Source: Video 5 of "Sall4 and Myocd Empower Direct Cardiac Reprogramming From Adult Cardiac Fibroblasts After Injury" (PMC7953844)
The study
The authors isolate cardiac fibroblasts from the infarcted tissue of adult mouse hearts after myocardial infarction (MICFs), deliver sets of transcription factor genes with doxycycline-inducible lentiviruses, and test whether the cells take on features of heart muscle cells.

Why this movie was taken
It is one of three movies (S3 to S5) of live MICF cultures about 4 weeks after transduction with GMTMS (Gata4, Mef2c, Tbx5, Myocd and Sall4). It is a single grey transmitted-light view, apparently phase contrast, of a dense cell layer; no fluorescent marker is shown. The mouse line used for this culture is not stated. Scale bar 100 µm (yellow, printed). No clock is printed, and the frame interval and playback speed are not stated; many frames are repeats.

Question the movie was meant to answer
Do cells in the treated culture show any movement of their own, and if so, where in the field and with what pattern over time?

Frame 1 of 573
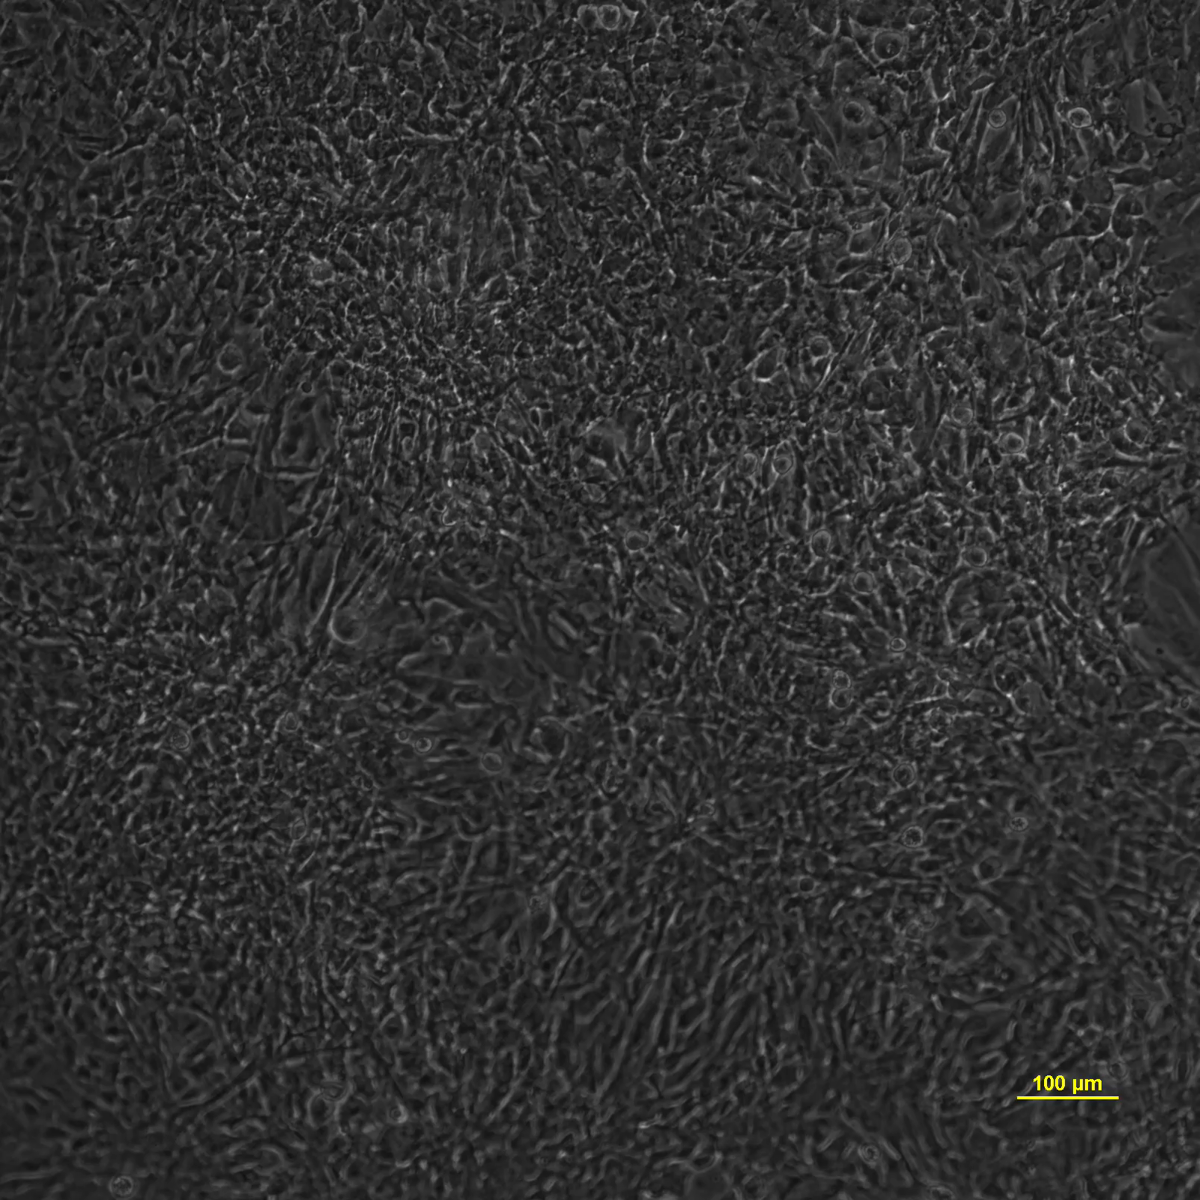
This culture began as fibroblasts from infarcted adult mouse heart, cells that normally build and remodel scar and do not beat rhythmically. About four weeks earlier they received GMTMS: Gata4, Mef2c and Tbx5 activate cardiac genes, Myocd drives muscle genes through SRF, and Sall4 is a developmental regulator that probably helps loosen fibroblast identity. In a working cardiomyocyte, each action potential lets in calcium, the sarcoplasmic reticulum releases more, and sarcomeres shorten and then relax; gap junctions pass the excitation to neighbours. The movie asks whether any cells here have assembled enough of that machinery to move on their own. Brief, repeated shortening that returns to the same position would favour beating, whereas crawling would displace cells progressively, and passive neighbours could be tugged by an active cell.

For now, the cells form a confluent, uneven layer across roughly 1.2 mm. Small, tightly packed cells fill the centre of the close-up, grading into bundles of aligned, elongated cells and patches of broad, flat ones, while scattered rounded cells are probably dying or loosely attached. This mixture fits uneven reprogramming but also ordinary crowding of fibroblasts. No striations are resolved, and one frame cannot reveal contraction, so shape alone does not identify cardiac-like cells.

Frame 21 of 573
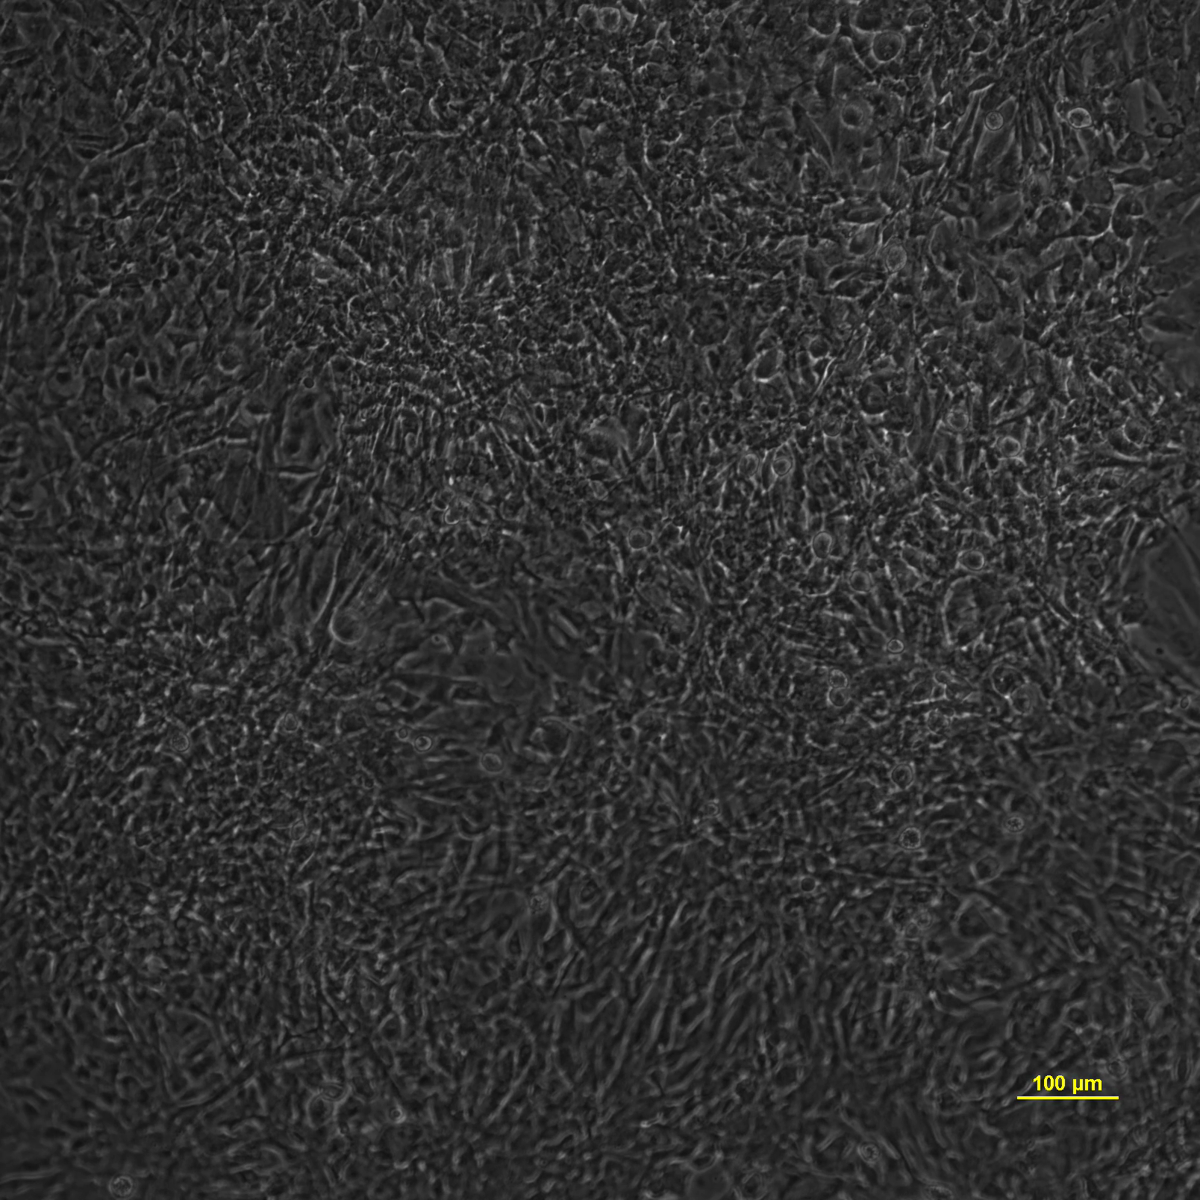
A contraction is travelling across the sheet, from the dense patch of small cells toward the broad polygonal cells in the other half. Cells on the flank of the dense patch are drawn about 6 µm toward it early in the interval and then begin to slip back. Next a second group, on the far side of the field, shortens and pulls its surroundings about 7 µm, and most of that pull is released by the end. By then rounded cells beside the broad polygonal cells have just been displaced about 5 to 10 µm. Cells at the extreme margins hold their positions, so this is not stage movement.

The compacted zone itself advances, so successive groups of cells probably shorten in turn by actomyosin, rather than one patch dragging everything. In a cardiac layer, current through gap junctions excites each neighbour, calcium rises and sarcomeres shorten; a mechanical relay between stretched myofibroblasts is another possibility. Rounded cells are probably passive riders that trace the strain. The second group has already pulled and largely let go, which argues against crawling or sustained tightening. One passage shows no rhythm.

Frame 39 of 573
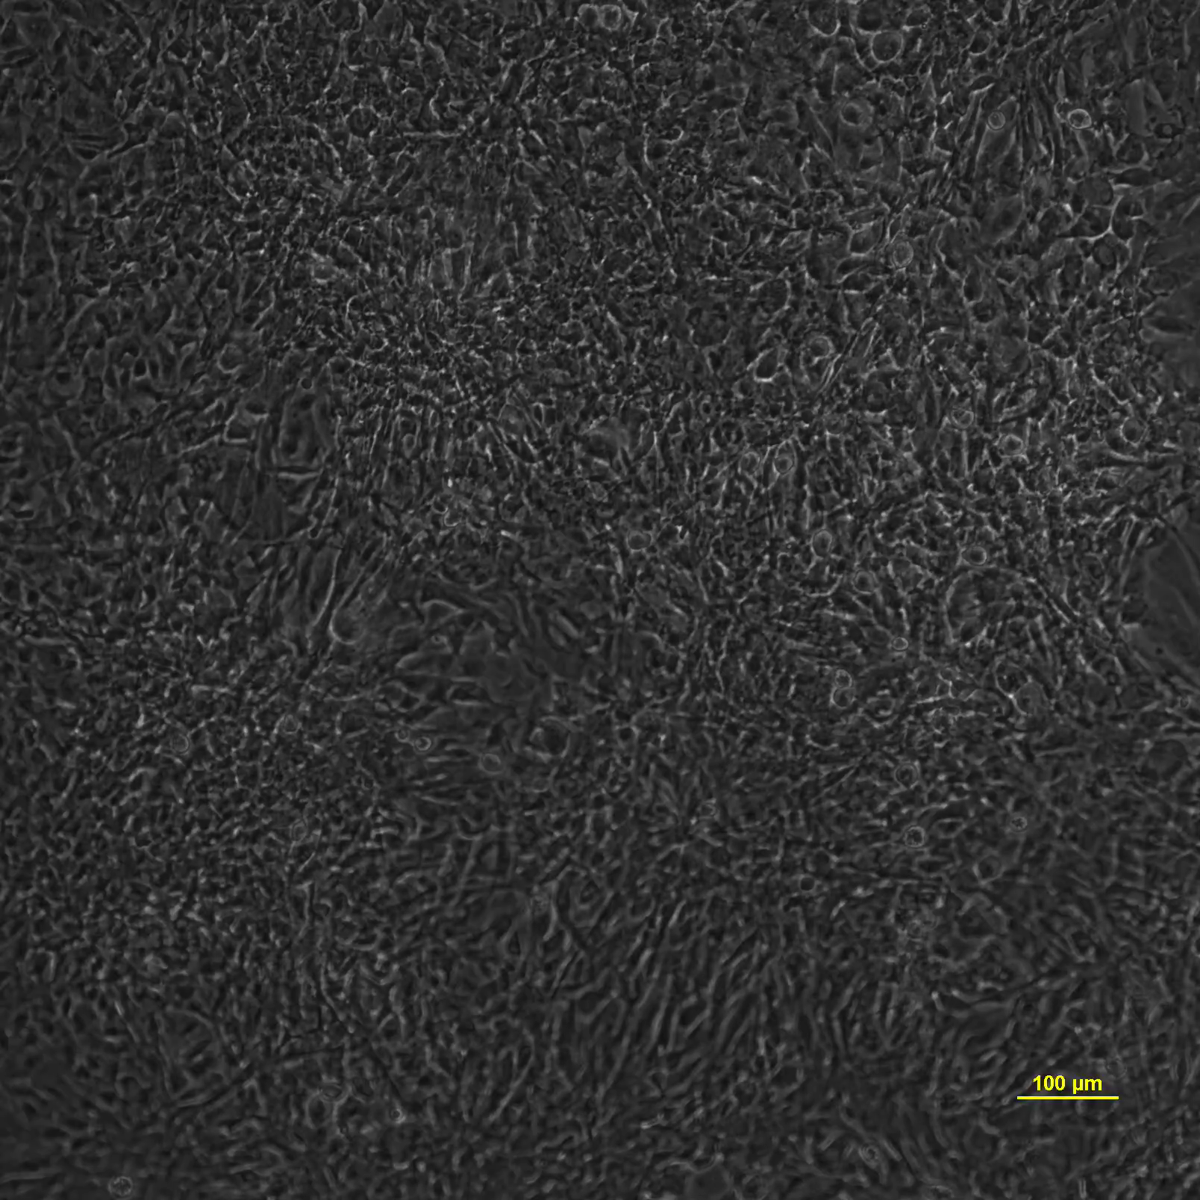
The contraction passes through the broad polygonal cells and runs on toward the far edge of their half, while the tissue it has crossed lets go. Rounded cells near the broad cells stay 5 to 10 µm from rest for the first part of the interval, cells nearer the far edge reach their greatest shift a little later, and both are on their way back at the end, many still about 3 to 6 µm short. In the opposite half, the layer around the dense patch slides back its last 2 to 3 µm and settles. The round-outlined cell near the broad cells, squeezed to a crescent at the start, has refilled.

This ordered pull and release favours a wave of brief shortening over fibroblast crawling or sustained myofibroblast tightening. In a cardiomyocyte, relaxation follows when calcium is pumped back into the sarcoplasmic reticulum or out of the cell and myosin releases actin, and stretched surroundings recoil. Something similar probably happens here, but neither calcium nor sarcomeres are visible, and one passage does not establish rhythm.

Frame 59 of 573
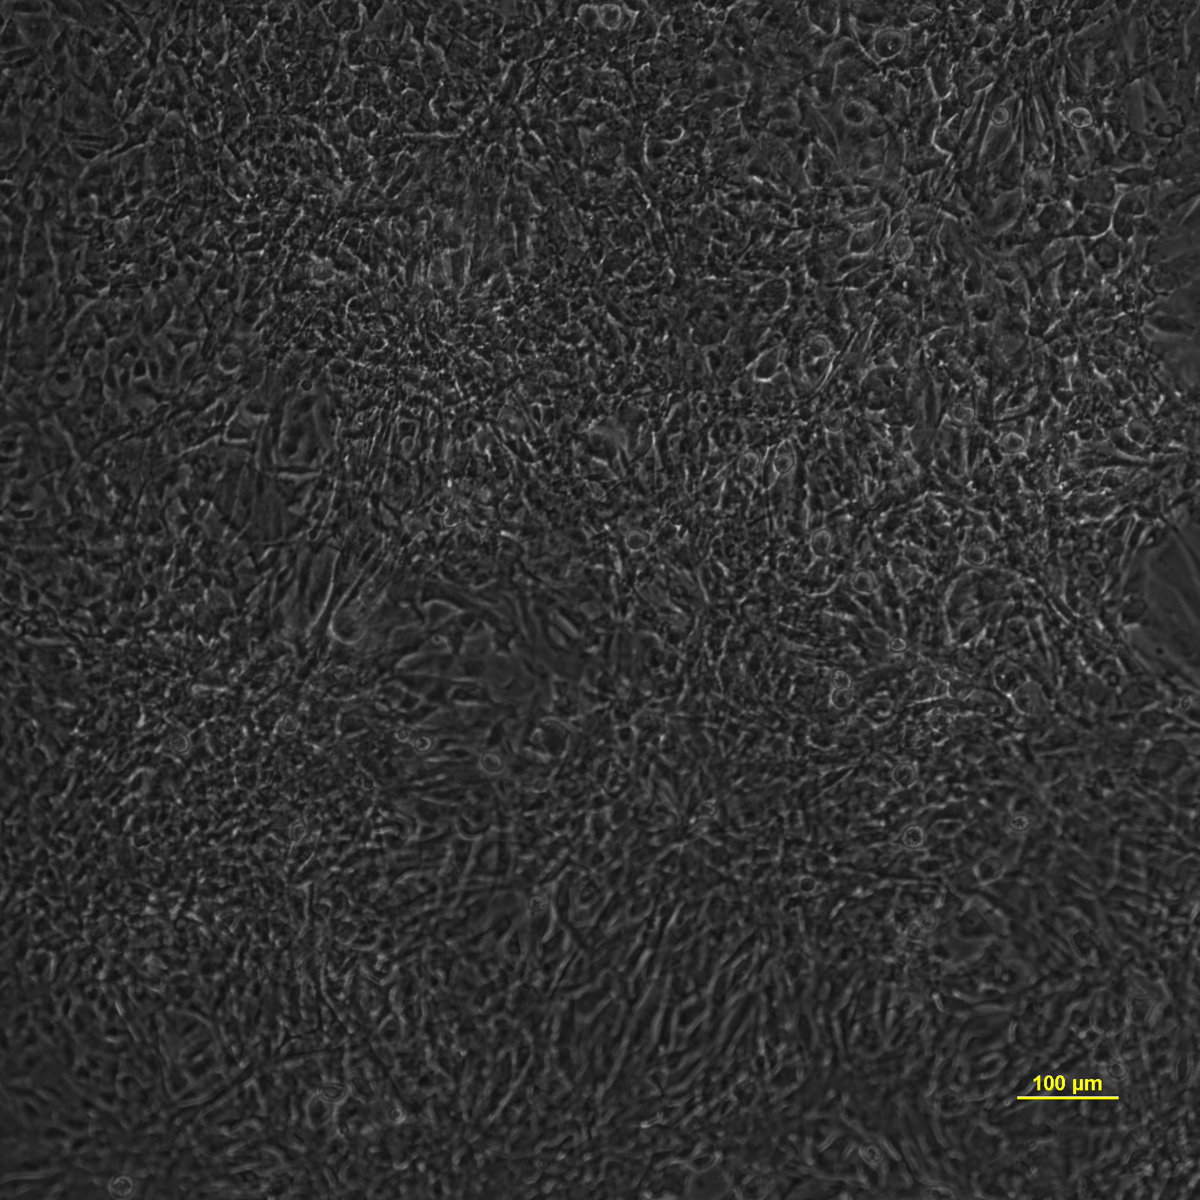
The sheet finishes relaxing and then rests. Rounded cells in the half with the broad cells move about 3 to 6 µm, most of it in the first part of the interval. They travel toward the broad polygonal and fanned-out cells, and this is the recoil of the earlier pull, because it carries them back the way they came. Tissue at the far edge of that half recovers last, by about 2 to 4 µm, as expected if the contraction left through it. The dense patch and its surroundings shift by less than about 1 µm, and by the end the whole field is nearly still.

This completes one shortening and relaxation in every part of the field that moved. Junctions and matrix probably supply the recoil. Cells keep their neighbours, and no second pull appears here. A pause with the whole sheet slack suits excitable cells waiting for the next stimulus better than myofibroblasts holding steady tension, although neither voltage nor calcium is seen.

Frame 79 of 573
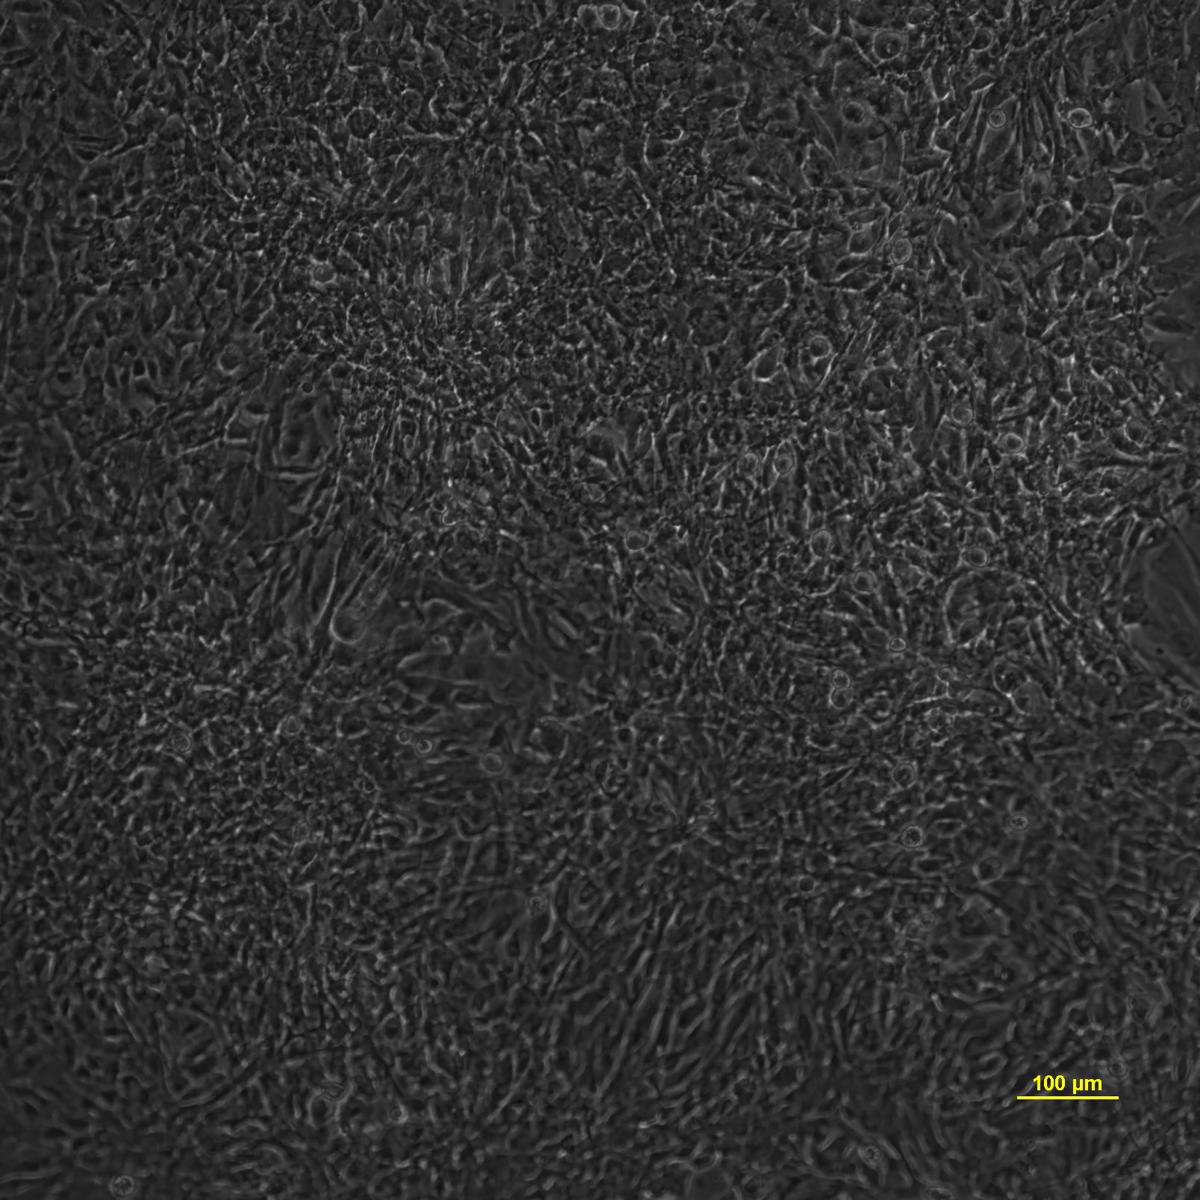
A new contraction starts in the half of the field that rested, and it begins near that half's outer margin. Cells there shift about 3 µm early in the interval, then cells around the neighbouring fan of elongated cells, and by the end the small cells of the dense patch are drawn about 4 to 6 µm toward the fan. The layer compacts in a band that advances from the margin, so the shift beside this fan is part of the contraction and not one loose cell being rocked.

In the other half, rounded cells beside the broad polygonal cells only drift by about 1 to 3 µm, slowly and without compaction. They could be tugged through the sheet by the upstream contraction, or be settling slowly after their own recoil.

The same order as before, dense-patch half first, suggests that excitation enters from one side and spreads from cell to cell. Calcium-triggered actomyosin shortening in coupled cells would explain this, although stretch passed between myofibroblasts could also relay it.

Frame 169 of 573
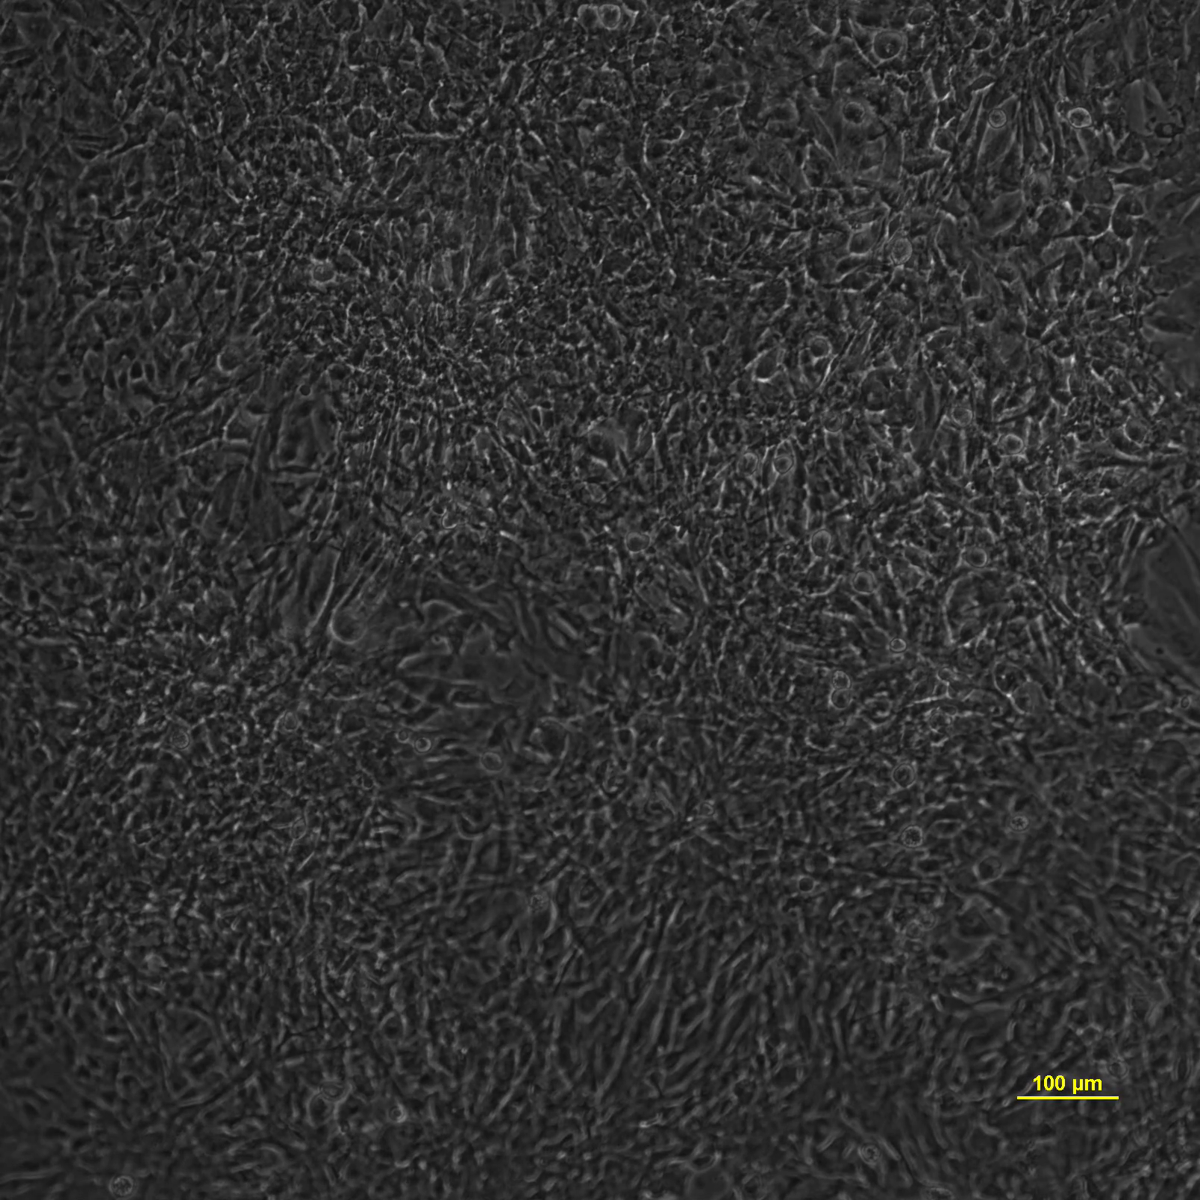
The sheet carries one whole contraction to its far side, rests, and starts another. The compaction that had reached the dense patch moves on, reaches the broad polygonal cells about 20 frames into the interval and displaces rounded cells there by roughly 6 to 10 µm. The far edge follows, and the sheet then lies almost still for about 20 frames. Cells near the outer margin of the dense-patch half next shorten again, starting near frame 140, about 78 frames after their previous start, and by the end the fan and the flank of the dense patch are under tension.

The last frame resembles the first because both catch the sheet with the dense-patch half contracting and the broad cells waiting. Neighbours are kept and there is no net creep, so the force is brief and the strain elastic. A second wave taking the same direction makes unrelated twitches of separate myofibroblasts less likely and supports a shared trigger passed between cells. Gap-junction coupling is the likely route, but it is not seen.

